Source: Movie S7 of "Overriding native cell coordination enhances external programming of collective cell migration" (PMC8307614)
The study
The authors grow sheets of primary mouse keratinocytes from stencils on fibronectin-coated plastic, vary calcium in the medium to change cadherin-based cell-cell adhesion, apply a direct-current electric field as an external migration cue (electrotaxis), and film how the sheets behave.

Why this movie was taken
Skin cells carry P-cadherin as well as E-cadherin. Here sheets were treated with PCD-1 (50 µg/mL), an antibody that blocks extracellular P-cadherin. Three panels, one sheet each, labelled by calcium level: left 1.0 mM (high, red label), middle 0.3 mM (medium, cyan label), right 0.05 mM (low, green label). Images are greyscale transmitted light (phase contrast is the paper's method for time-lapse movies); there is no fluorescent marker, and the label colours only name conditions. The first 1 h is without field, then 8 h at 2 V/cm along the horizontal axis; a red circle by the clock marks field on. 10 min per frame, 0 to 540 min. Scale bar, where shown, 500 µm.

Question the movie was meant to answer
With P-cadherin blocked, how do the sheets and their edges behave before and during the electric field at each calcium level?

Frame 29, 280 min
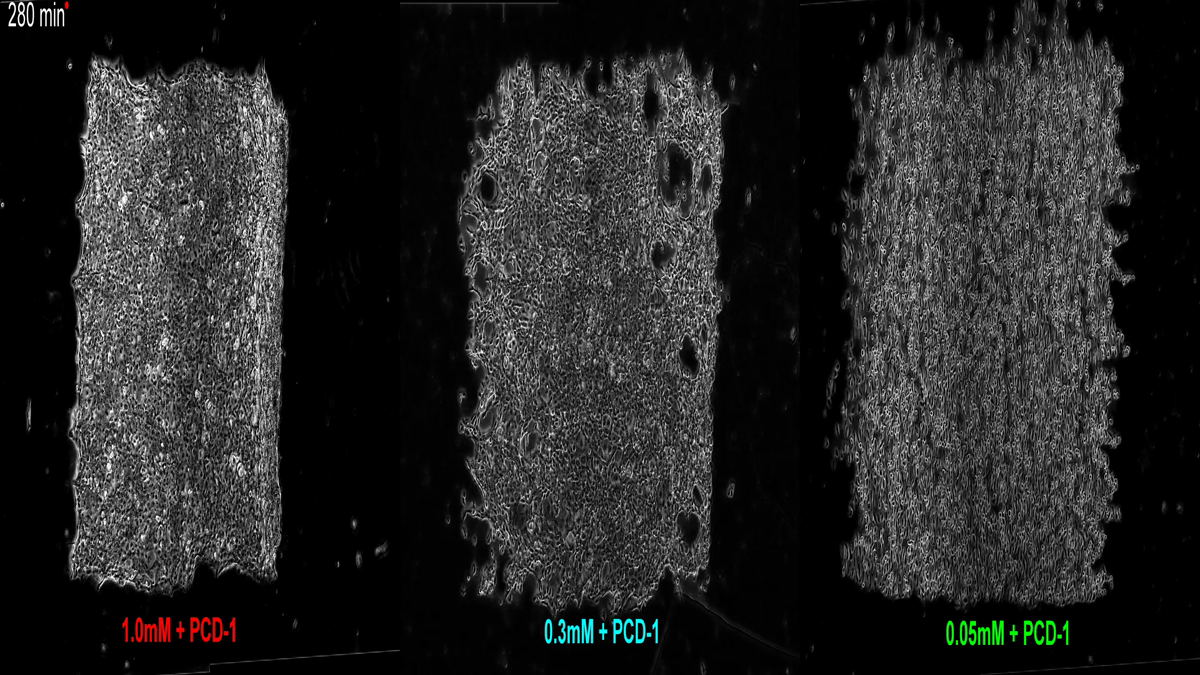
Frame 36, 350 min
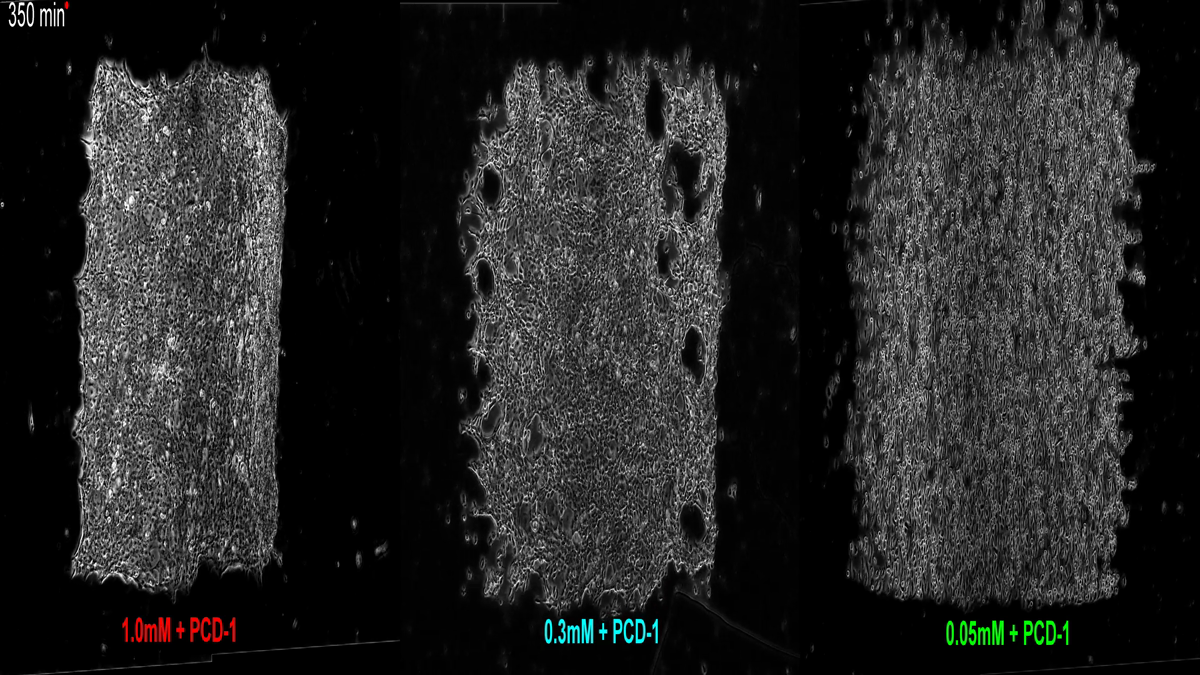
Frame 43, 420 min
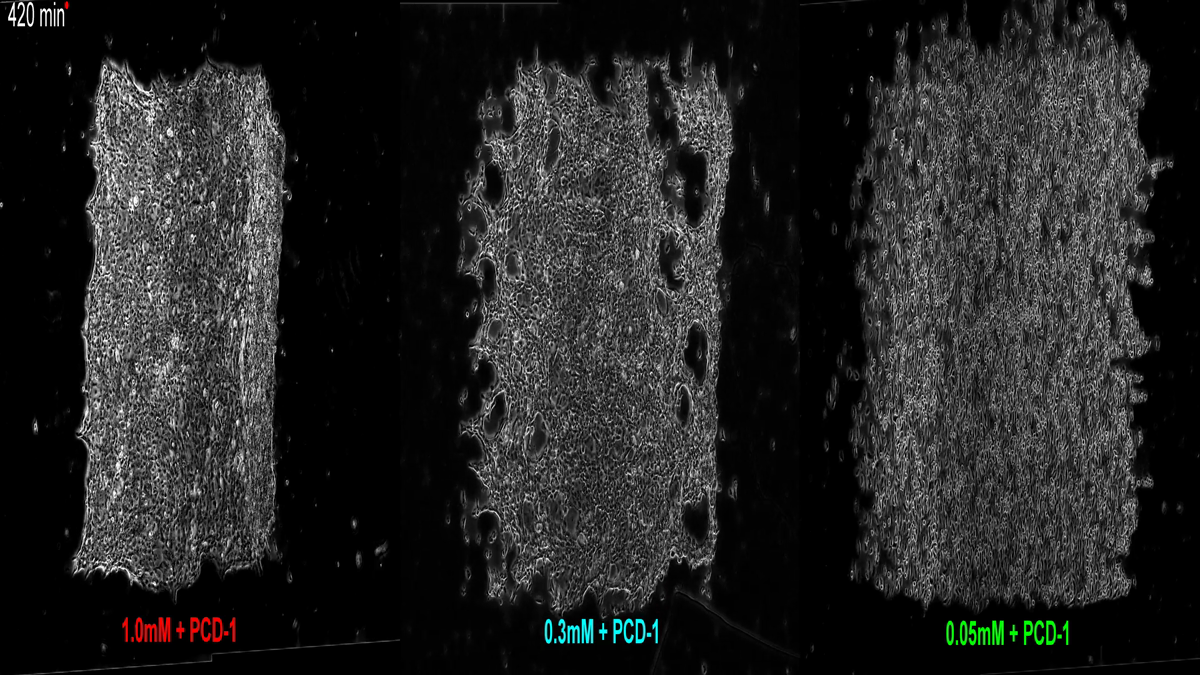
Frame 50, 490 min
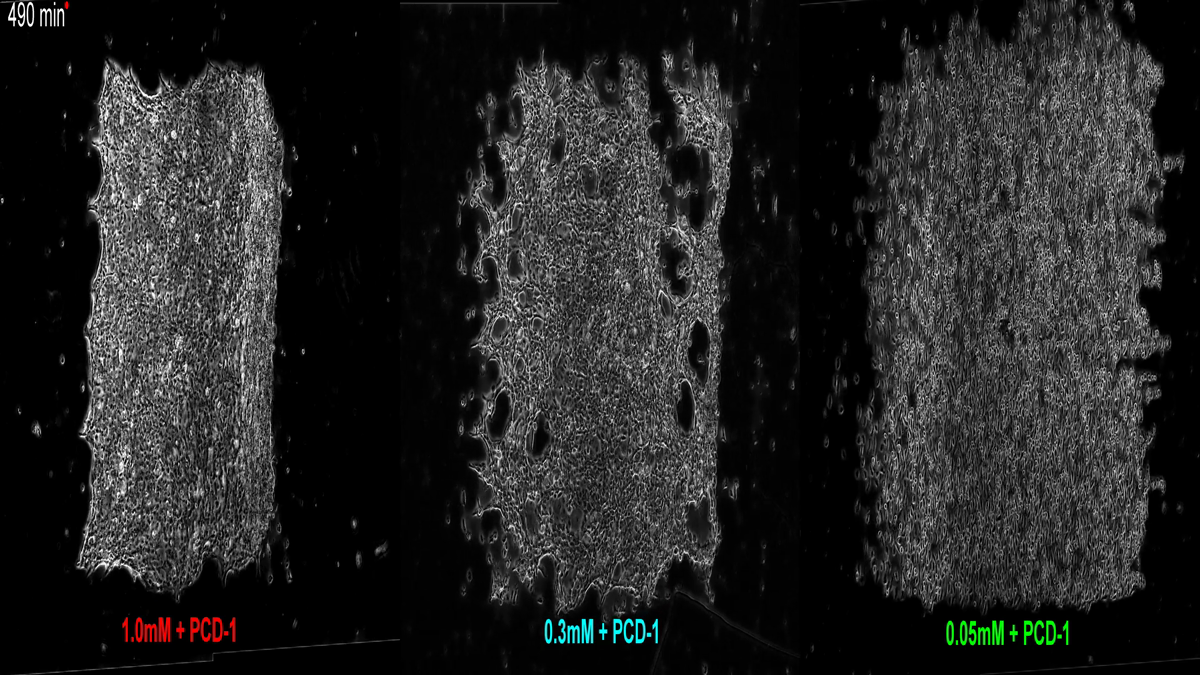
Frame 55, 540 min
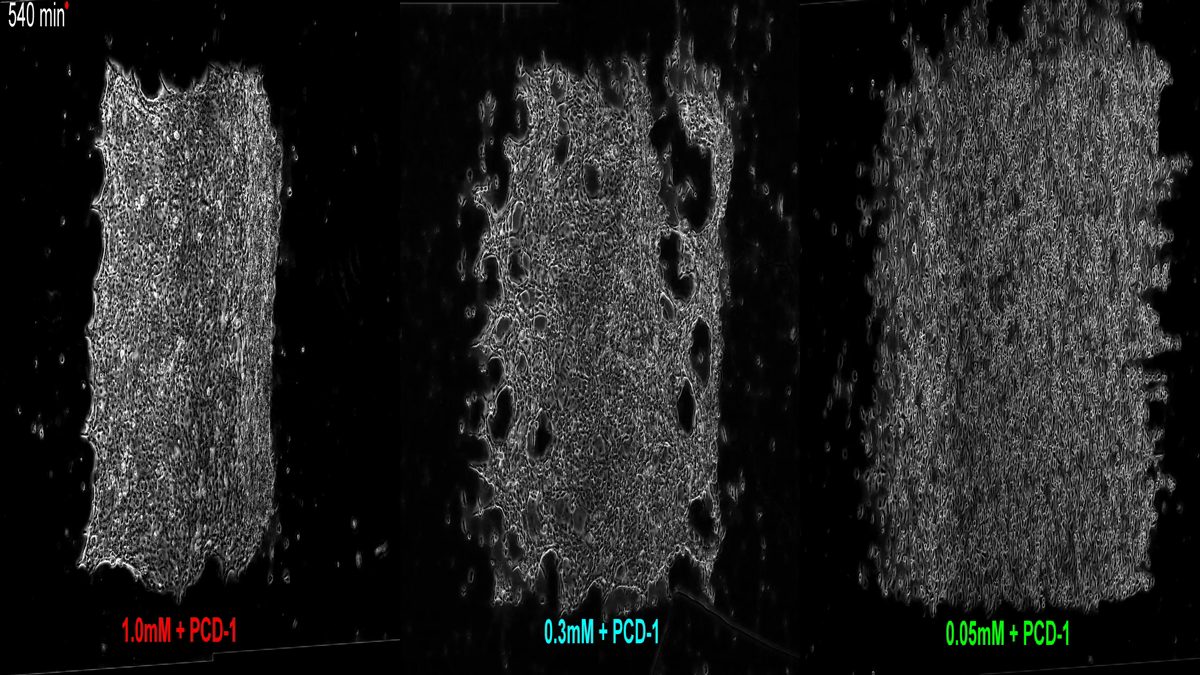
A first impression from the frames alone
A leading strip largely freed from the interior by tears still does not migrate. Seen: holes behind the upper leading border enlarge and merge until the outer strip hangs on by a few bridges and finally a thin band. Free substrate lies ahead of it, yet the outer border stays almost where it was before the tears merged. If edge cells were healthy and only held back by E-cadherin links to slower or crowded followers, cutting those links should let them go. Inference: these edge cells are themselves field-insensitive, injured or firmly anchored, or are held laterally by tension along the strip. The tears therefore act as an accidental severing experiment on what stalls the edge.

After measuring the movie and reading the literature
Torn-off front strip creeps forward, then stalls
In one skin-cell sheet, a front strip almost torn off from the cells behind it did move with the electric field and then slowed to a near stop, as did almost the whole front of that sheet, torn or not, so it does not show that its cells ignore the field.

The decisive test is missing: the strip is nearly cut free only in the last few frames and remains joined below, so this movie cannot show what a freed strip does. It is one strip in one sheet, with no death dye.

What is seen. Holes behind the upper front merge until 97% of rows are torn at frame 55. The strip did migrate: about 146 um by frame 34 and 55 um more by frame 55. Its outermost cells moved at 1.0-1.1 px per frame soon after field-on, 0.58 in frames 34-43 and 0.11 in frames 44-55, while cells 25 px deeper kept 0.65. Thus its cells answered the field before its edge stalled, and 'still does not migrate' holds only for the last two hours.

The late stall is not special to the strip. Of 16 segments along this front, 13 move at 0.16 px per frame or less in frames 44-55, with no relation to how torn they are (rho -0.08). Only one segment is wholly untorn, so the comparison is graded, not torn against intact.

What went against me. More torn segments advanced more in frames 34-55 (rho 0.73, neighbours not independent), so I cannot say tearing had no effect; a faster front may equally have opened the holes. Cells just behind the hole stalled or drifted back. Of five moving objects ahead of the front two were fast and three slow; one fast one left this strip's border. And untreated 0.3 mM rims start near zero and recover to 0.64-0.75, whereas this rim starts at 0.7 and falls to 0.15.

Reading. The strip most probably (~50%) belongs to the slow leading rim known from this paper: plotted in Fig. 2A and S5, dye-positive in Fig. 3A and S6, and absent in the measured sheet with E-cadherin blocked. Those figures are of sheets without PCD-1, and the reversed time course is a real mismatch. Lateral cohesion along the strip (~20%), partial release (~10%) and general fading (~10%) remain. The cause, injury included, is untested here.

The first reader's inference of field-insensitive or anchored cells is not supported for the strip's early life; acquired injury late is open. The paper's PCD-1 figures (S7, S8) average whole sheets and do not show the strip. What is left as new is small: one case where a front's late stall did not depend on its connection to cells behind. A laser-cut island with a death dye would decide.

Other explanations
1. Lateral tension, adhesion along the strip or its ends holds it: ~20%. For: the middle (edge x 731-735) leads the parts above (720-724) and below (~725); DECMA-1 sheet has no rim. Against: 13 of 16 segments stall whatever their tearing. Not measured.
2. Tearing partly releases the strip: ~10%. For: more torn segments advanced more in frames 34-55 (rho 0.73), and strip segments were the fastest in frames 34-43. Against: no rise with severance; 110-140 goes 0.87, 0.75, 0.22, 140-170 goes 0.90, 0.64, 0.10, 170-200 goes 0.41, 0.48, 0.10. The reverse order (faster front makes the holes) fits equally.
3. Sheet-wide fading of the response: ~10% as main cause. For: interior falls 1.09 to 0.74 and Fig. S7 and S8 show decline. Against: rim falls far more.
4. Strip cells field-insensitive throughout: ~5%. Against: 1.0-1.1 px/frame early, 0 before the field. Late acquired insensitivity or injury is not excluded.
5. Drift or splice artefact: <1%. The remaining ~5% is unassigned.

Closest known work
Nearest, opened: PMC8307614 (source). Same: slow, damaged leading rim in adhesive keratinocyte sheets, abolished by E-cadherin block. Left as new: one near-severed strip whose rim stalls late like the rest of that front, in a PCD-1 sheet whose rim slows with time instead of recovering. Also opened in passages: PMC8962779 (MDCK edge and bulk zones in a field; no tears in the passages read) and PMC10925272 (model of regional speeds; no severing in the passages read). Abstract only: PMC10365154 (HaCaT leader polarity, CD9), PMC6110746 (followers select leaders, no field), PMC13469578 (spontaneous holes in monolayers).

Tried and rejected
Drift and splices: none. First-pass edge detection caught stray cells, so per-depth PIV and 16-segment counts were used. My earlier statement that the strip stays joined at top and bottom was wrong: the hole opens outward at frame 55. My earlier 'untorn border' was only partly untorn; 1 of 16 segments is wholly untorn. My earlier reliance on one fast cell was too strong: 5 moving tracks range 0.31-1.57 px/frame. Literature search for severed strips under a field: none found, titles and abstracts only. S4 and S8-S10 not opened.

